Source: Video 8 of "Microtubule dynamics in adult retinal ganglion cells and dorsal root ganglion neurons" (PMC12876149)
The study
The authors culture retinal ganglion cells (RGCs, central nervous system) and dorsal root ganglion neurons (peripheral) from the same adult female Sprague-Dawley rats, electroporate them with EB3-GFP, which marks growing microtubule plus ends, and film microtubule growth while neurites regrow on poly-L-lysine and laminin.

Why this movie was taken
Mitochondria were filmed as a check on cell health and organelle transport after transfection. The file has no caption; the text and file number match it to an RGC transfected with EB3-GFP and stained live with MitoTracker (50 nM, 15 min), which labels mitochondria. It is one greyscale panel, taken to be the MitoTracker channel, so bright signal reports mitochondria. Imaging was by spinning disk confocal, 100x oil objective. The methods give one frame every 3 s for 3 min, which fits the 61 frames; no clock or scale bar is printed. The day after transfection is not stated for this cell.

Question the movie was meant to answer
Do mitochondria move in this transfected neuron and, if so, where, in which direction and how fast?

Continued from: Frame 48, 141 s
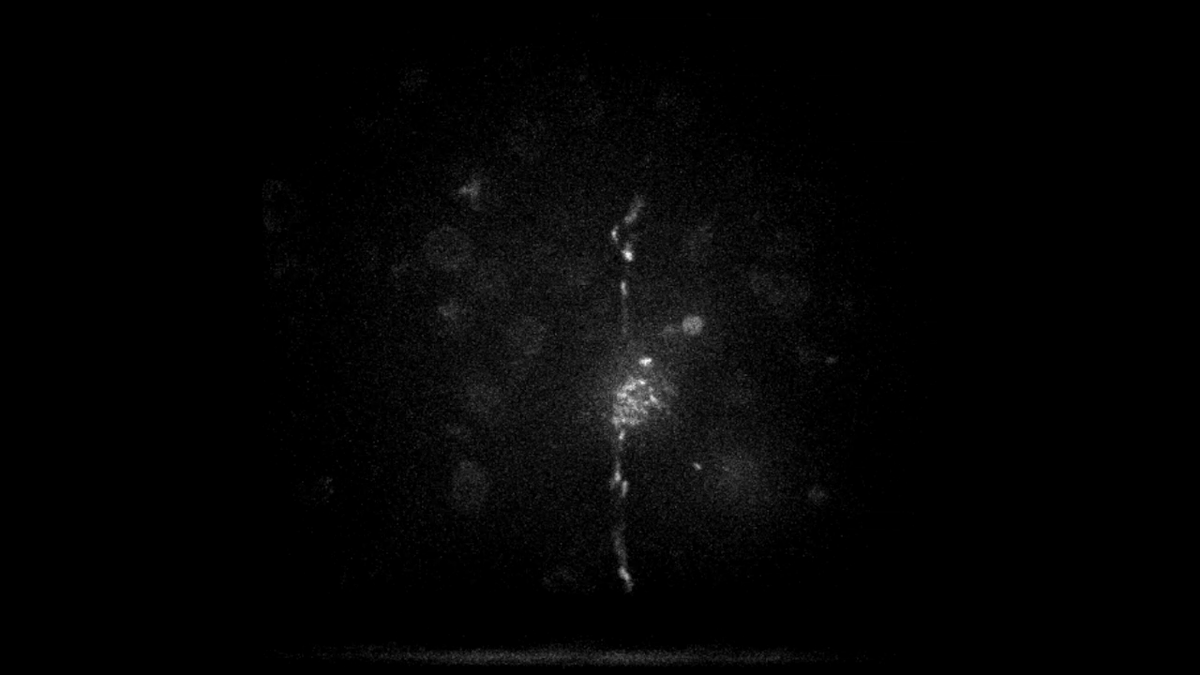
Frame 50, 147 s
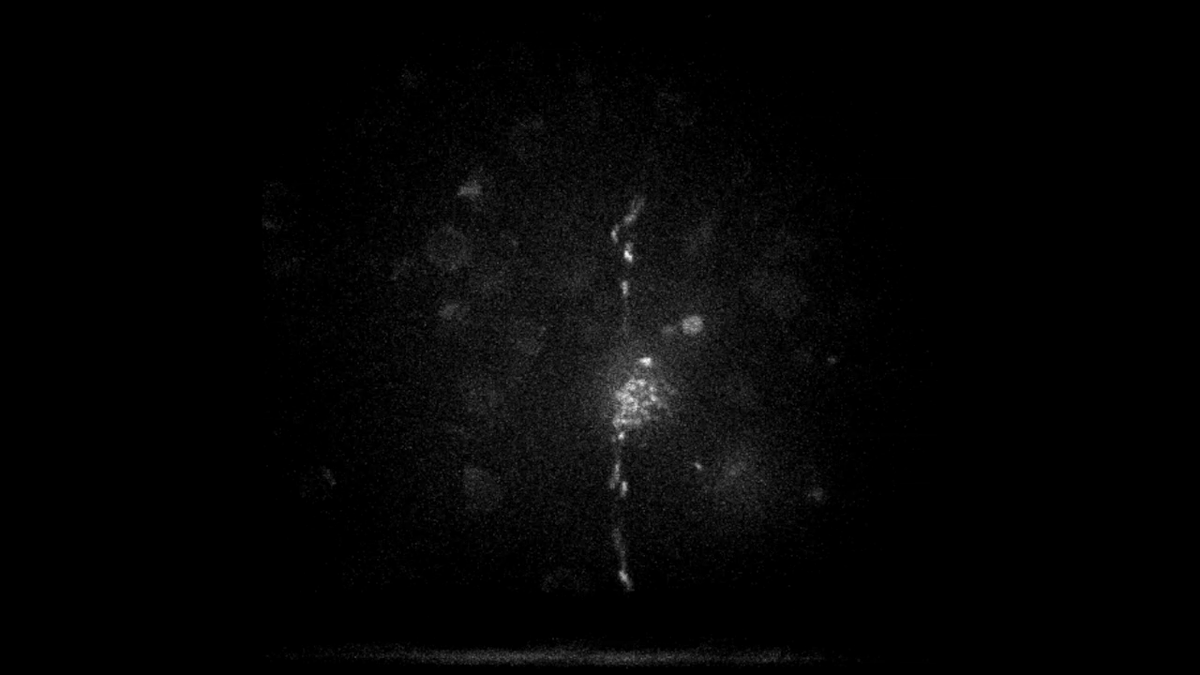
The looped mitochondrion in the swelling of one neurite takes a short step toward the soma without wholly leaving its site. Its brightest part shifts by roughly 2–3 µm on the assumed soma width, nearly all of it between 141 and 144 s, then barely advances by 147 s, while its partner stays put and some signal remains in the swelling. The first part of that step is as fast as the earlier outward run, so a brief motor-driven pull on a partly tethered tubule is plausible, though tilting or a passing neighbour could also redistribute the signal. The thread ahead of it persists, beaded at 144 s and fainter at 147 s, so it was not a one-frame artefact. It gains little length, and the mitochondrion at the neurite base holds its place, so this is a short step with remodelling, not a sustained run.

In the opposite neurite, the outer mitochondrion regains its outer extension. The merged signal at 141 s was therefore probably temporary overlap or tilt rather than lasting fusion. The isolated mitochondrion remains docked, and somal tubules stay distinct.

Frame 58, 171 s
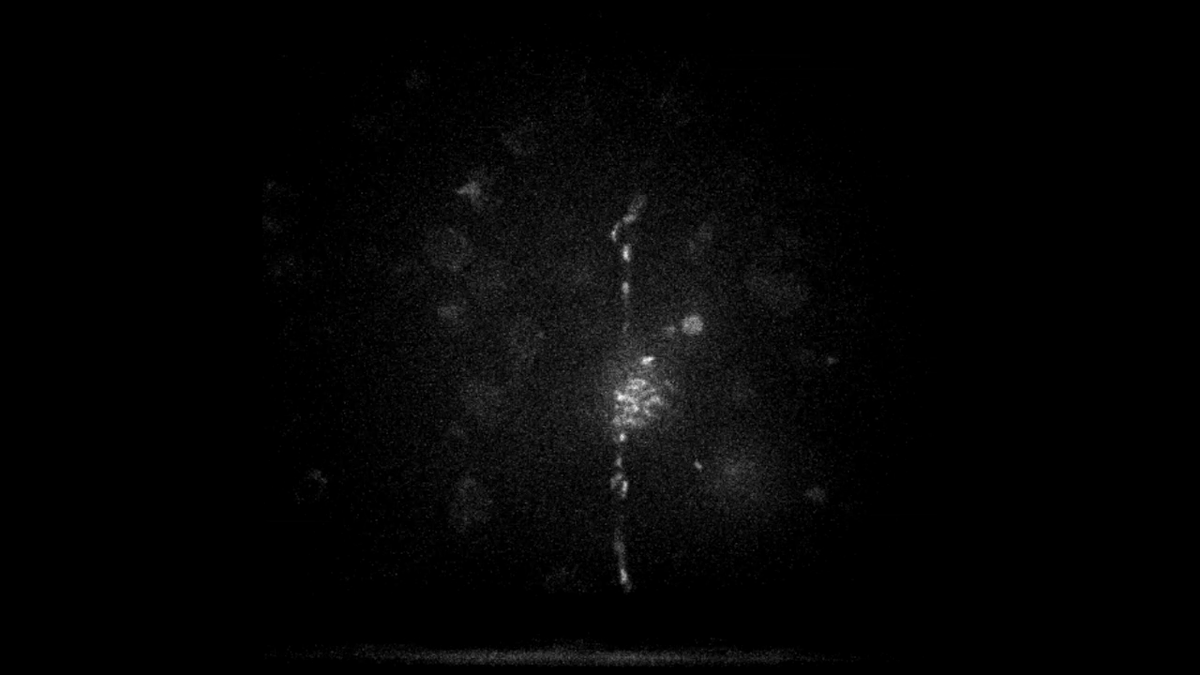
The stretched mitochondrion in the swelling of one neurite now resolves into two parts, the best candidate for division in this movie. At 150 s its inner, brighter part still trails back to the swelling; by 156–159 s that link thins to a gap, leaving a small spot nearer the soma while the rest rejoins its partner in a looped arrangement. The spot then keeps its place through 171 s, so this is a short displacement followed by docking, not a sustained run. Since 141 s the leading part has moved about a quarter of a soma width.

Pulling on a tethered tubule followed by fission could produce this, and in other cells Drp1 constricts mitochondria this way. Two mitochondria that had only overlapped could also part, and a link can leave focus, so fission is unproven. The gap lasts from 159 through 171 s, which argues against flicker.

Elsewhere docking continues: the opposite neurite's outer mitochondrion straightens in place, the isolated one stays put, and somal tubules remain distinct, with no sign of swelling.

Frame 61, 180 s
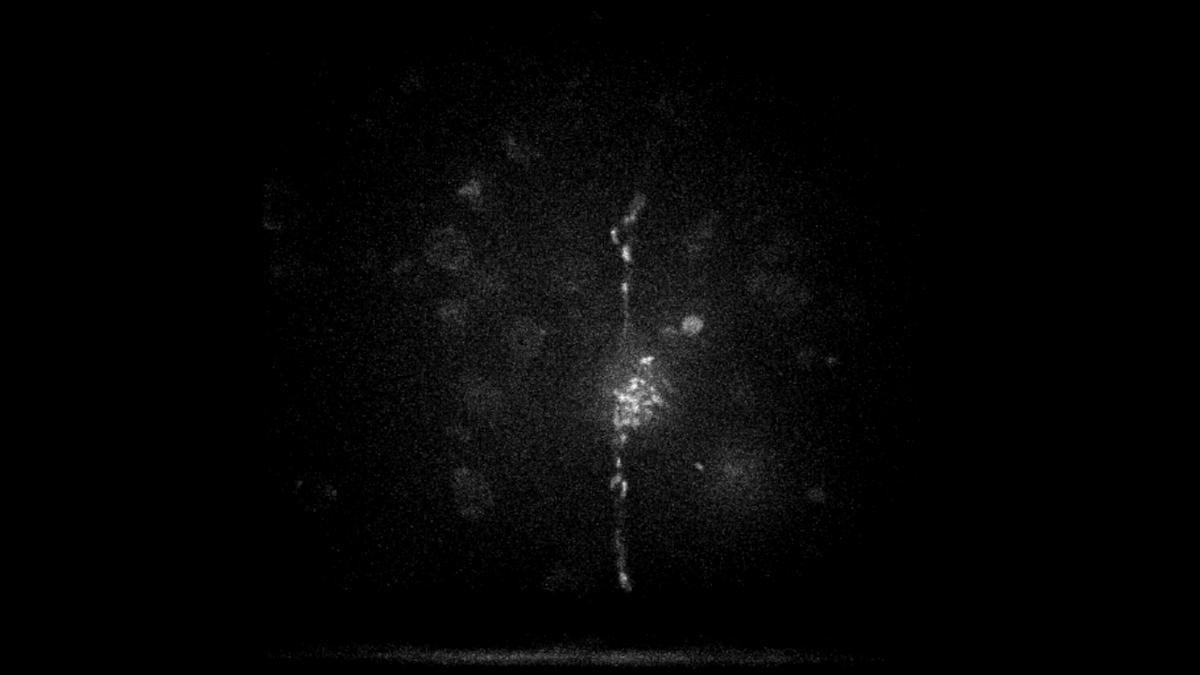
Docking holds to the end of the film, with no directed run in these last 9 s. The small mitochondrion that parted from the looped pair keeps its place and stays separate through 180 s, so the separation is stable, although division of one organelle still cannot be told from two that had overlapped. The pair itself opens from a ring into two pieces without leaving its swelling, probably by tilting or local movement.

In the opposite neurite, the faint line toward the soma strengthens beside the docked mitochondrion, clearest at 180 s. It has varied in strength for most of the film and has no advancing bright end, so a slender mitochondrion or weak dye in the neurite fits better than a traveller. Somal tubules change pattern but remain distinct, with no sign of swelling.

Over three minutes, then, mitochondria can move in this neuron but mostly stay put: one convincing outward run, at roughly 0.3–1.4 µm/s on my assumed scale, one short shift toward the soma at the swelling, and a few partings of small spots that go nowhere far. The motors remain unidentified.

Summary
An adult neuron spreads energy supply and calcium buffering along its neurites by moving some mitochondria on microtubules and docking others. In other neurons kinesin-1 and dynein drive the movement. This retinal ganglion cell kept nearly all its resolved neurite mitochondria docked for three minutes, including the bright ones in one neurite and the looped pair in a swelling of the other.

The exception was a small mitochondrion-like organelle that ran outward from the soma from about 27 s. It overlapped a docked mitochondrion at 39–42 s, passed it by 45–48 s and was lost by 51 s. Both probably lie in a thin, weakly labelled third process: a very faint line joins soma and docked mitochondrion even outside the run. At 135–159 s a mitochondrion at the swelling shifted toward the soma, its outer tail withdrawing as its inner end advanced, and a small part separated and stayed put to 180 s. Smaller spots also parted briefly, between soma and swelling at 24–36 s and beside the opposite neurite's outer mitochondrion at 57–81 s. Somal tubules changed pattern, probably mostly through focus, but stayed crisp without visible swelling, consistent with a viable, energised cell, though potential was not measured.

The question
Partly. Yes, at least one mitochondrion-like organelle moves: it runs away from the soma in the probable third process, from 27 to 48 s, most clearly at 33–48 s. It averages roughly 0.4–0.9 µm/s, with steps of about 0.3–1.4 µm/s at 36–48 s, because I assumed a 10–20 µm soma and no scale bar is printed. A second, weaker case is a short shift toward the soma at 141–150 s, about 2–5 µm at roughly 0.2–0.5 µm/s on the same scale, if it is one organelle. No sustained run appears in the two obvious neurites at 0–180 s, and the swelling-bearing one leaves the field before any tip is seen. One cell, one focal plane and one-frame-per-3-s sampling cannot give a mobile fraction, identify the motor, or exclude an effect of transfection without an untransfected control.

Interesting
First, the traveller met a docked mitochondrion and moved on. The brightness at the meeting was about the sum of the two, and the docked one then resumed a fade that had begun before they met, so simple passing is enough to explain it. In fly motor axons, stationary and moving mitochondria do fuse and divide regularly (PMC4705540), so brief exchange remains possible. I am fairly sure of the passing and have no evidence for exchange. Photoactivating a matrix marker in one partner would test it. The docked one lost over half its signal by about 80 s while bright mitochondria in the opposite neurite did not, so it may have left focus or lost dye or potential; a z-stack with a potential-independent marker would tell.

Second, the separation at the swelling could be fission after a motor pulled on a tethered tubule. The piece can be followed from the swelling as both ends of its parent shift toward the soma, which favours real movement; my confidence in movement is moderate, but in fission it is low, because two overlapping mitochondria could part in the same way. Fast volumetric imaging with labelled Drp1, with and without Drp1 inhibition, would separate these.

Third, mitochondria persist at particular sites, including the swelling, which could mark local energy demand or anchoring. I am confident of the persistence, not its cause. Imaging EB3 comets, calcium and ATP at these sites, and knocking down syntaphilin, would test whether microtubules, demand or tethers hold them there.

